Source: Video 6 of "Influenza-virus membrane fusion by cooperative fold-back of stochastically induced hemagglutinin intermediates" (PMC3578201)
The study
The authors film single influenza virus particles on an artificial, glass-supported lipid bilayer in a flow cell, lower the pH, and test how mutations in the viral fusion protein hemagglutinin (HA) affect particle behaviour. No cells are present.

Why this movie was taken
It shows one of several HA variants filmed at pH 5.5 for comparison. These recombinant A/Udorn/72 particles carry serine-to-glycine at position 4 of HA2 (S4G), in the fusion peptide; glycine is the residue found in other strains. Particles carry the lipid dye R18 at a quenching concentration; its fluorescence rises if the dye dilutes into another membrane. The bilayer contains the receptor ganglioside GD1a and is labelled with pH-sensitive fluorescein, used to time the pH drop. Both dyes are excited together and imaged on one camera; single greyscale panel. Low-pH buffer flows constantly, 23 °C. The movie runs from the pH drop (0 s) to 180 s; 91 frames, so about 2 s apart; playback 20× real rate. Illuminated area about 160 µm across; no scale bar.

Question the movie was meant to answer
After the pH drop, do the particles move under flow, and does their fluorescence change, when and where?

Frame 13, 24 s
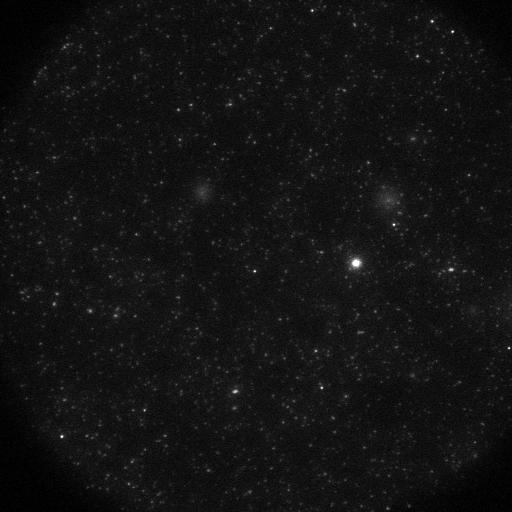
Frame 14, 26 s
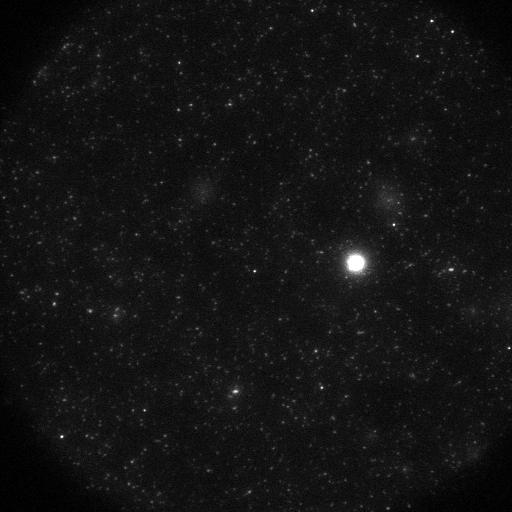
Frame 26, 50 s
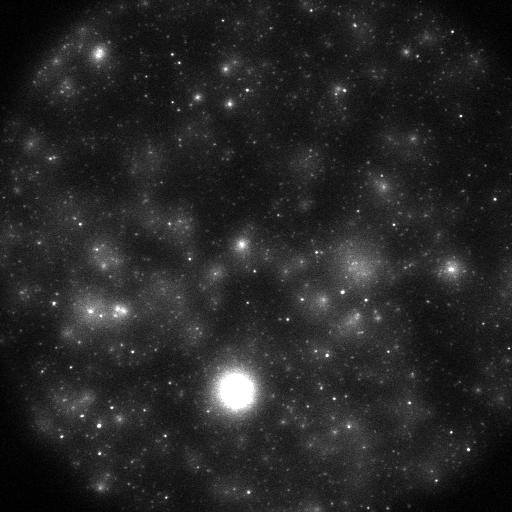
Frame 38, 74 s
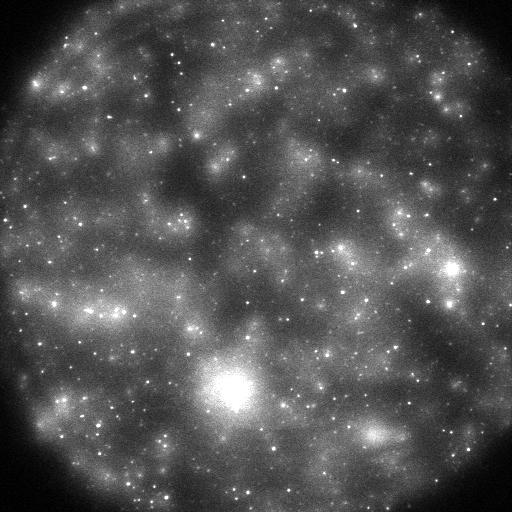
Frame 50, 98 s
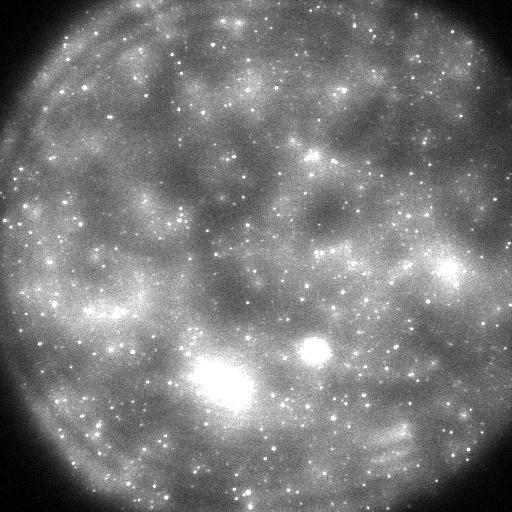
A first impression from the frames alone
Compact bright points seem to appear in groups inside or beside earlier dye clouds. Seen: a flare on the left at about 40 s becomes a cloud at 46 s, and by 50 s a row of three to four compact bright points sits inside it. Other groups of three to five compact points emerge inside existing clouds at 66-92 s, and the central doublet or triplet later becomes a merging band. Inference: a merger may raise the chance that an arrested neighbour changes, through altered bilayer tension or lipid composition, or R18 from the bilayer may enter already connected particles. Local particle density or a clump breaking up could give the same pattern.

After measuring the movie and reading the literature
Glowing virus groups look mostly like chance
Flu particles that light up in little groups near spreading dye do so about as often as expected if each particle fires on its own; only a weak link between neighbours, at most a few percent more close pairs than chance, could be hidden in the data.

One test is missing and cannot be run here: mixing dyed with undyed particles. What can be tested is whether brightenings are grouped in space and time.

Influenza particles stuck to an artificial membrane light up when their membrane merges with it, because a crowded dye is diluted. The first reader saw compact bright points appearing in groups inside earlier dye clouds and asked whether one merger makes its neighbours change.

The scenes are real. On the left, one particle flares at 36-42 s, its dye spreads, and by 50 s a row of points stands in the haze. But most points are not new: six of eight there, and 256 of 286 across the field, sit on particles arrested by 14-20 s. Of the row's seven measured onsets, three precede the flare and three follow it.

I ran the shuffling test that the reader proposed. Of 1,166 arrested particles, 553 brightened stepwise. Close pairs firing within 12 s numbered 565 against 529 after shuffling, a 7% excess (p 0.018, one of many tests). For the 320 compact points there was no detectable excess: 190 against 181.5. Within the frames named, the result was 436 against 420. Planted triggering in 20% of events was usually caught, in 10% often missed.

Videos 4, 5 and 1 show groups by eye but no significant clustering over the full window. Some results lean the other way. All four movies together have 4% more close pairs than chance (z 2.0), and Video 1 reaches z 2.16 in frames 20-47. Yet the order is wrong for triggering: an excess after large flares appears in this movie only, and in Video 1 it precedes them.

Do compact points arise inside clouds? Among the 80 strongest steps, 7 started in a cloud, with 7.9 expected; soon afterwards 15 were in one. The haze thus tends to rise with or after the point; its source is inferred. For Video 1's strong steps the surroundings were already somewhat bright, which I cannot explain. Dye uptake from the membrane has weak support: here, particles that never stepped lost contrast on average, although contrast change tracked local dye slightly. Arrested particles are spaced randomly, so clumping is not needed.

The source paper scores particles singly and, in the text and figures I opened, has no spatial analysis. A methods paper describes the expanding cloud as expected.

My conclusion is mostly independent merging in a crowded field. A weak influence on about a tenth of events remains possible; its cause is untested.

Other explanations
1. A merger triggers neighbours (tension or lipid change), about 6% as a weak effect. For: pooled +4%; in this movie, after the 60 largest flares, 79 onsets against 66.2 (z 1.88; 6-15 px z 1.99) and no excess before them (67 against 65.1). Against: forward z in Videos 4, 5, 1 is -0.16, -0.81, -1.06, with backward excesses up to z 2.4 in Video 1, which is the wrong order for triggering; many tests were run; flare light can create false close onsets. Mechanism untested.
2. R18 from the bilayer enters connected particles, about 4% as a main cause of compact points. For: contrast change tracks local dye weakly here (rho 0.12, p 0.003) and in Video 5 (0.09); in Video 4 non-stepping particles gain contrast on average. Against: here contrast falls on average in every quartile (-1.5 to -0.6) and Video 1 has rho -0.06. Minor uptake not excluded.
3. Local particle density or clumps: not seen in 4 of 4 movies (6-30 px pairs 1.00-1.02 of random, z up to 1.6). The left row does hold several unusually bright sites.
4. Patchy bilayer or uneven pH arrival, about 3% as a main cause: could give the small shared timing in this movie and Video 1, symmetric in time; no excess here at 30-200 px, though Video 4 has z 2.1 at 90-200 px.
5. Detection bias: the low 46th-percentile ring value before onset here, and 41st in Video 4, are at least partly due to missed small steps in haze; strong steps give 0.536 and 0.447.

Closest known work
PMC3150058 (opened, passages) is nearest: same kind of assay with a different lipid dye; describes bursts and an outward expanding cloud around hemifused particles. It accounts for the clouds; I saw no test of neighbours there. PMC3578201 (opened, source): same movie; scores particles one by one. PMC4755761 (opened, passages): HA cooperation within one particle; nothing found on coupling between particles. PMC5067655, PMC3295812, PMC9761668 (search abstracts only): single-virus kinetics. Floyd 2008 did not appear in searches and was not read. What is left as new is only a mostly negative spatial test.

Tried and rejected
A first detector without particle sites gave thousands of likely noise events in Videos 4 and 5; replaced by noise-scaled onsets at fixed sites. A background measure that included the particle's own halo made lit compact points seem to lie in brighter areas (54.5 against 38.9 at frame 26); a ring measure before and after onset replaced it. My earlier statement that compact points start in dimmer surroundings was dropped, because strong steps, which haze does not hide, start in average surroundings. Background-rank over all 553 onsets: 0.510, z 0.8 against all unlit particles, but 0.539, z 3.0 when compared only with particles that fire later; 0.517, z 1.3 after dividing by starting background, so this is read as fixed differences in brightness between places.

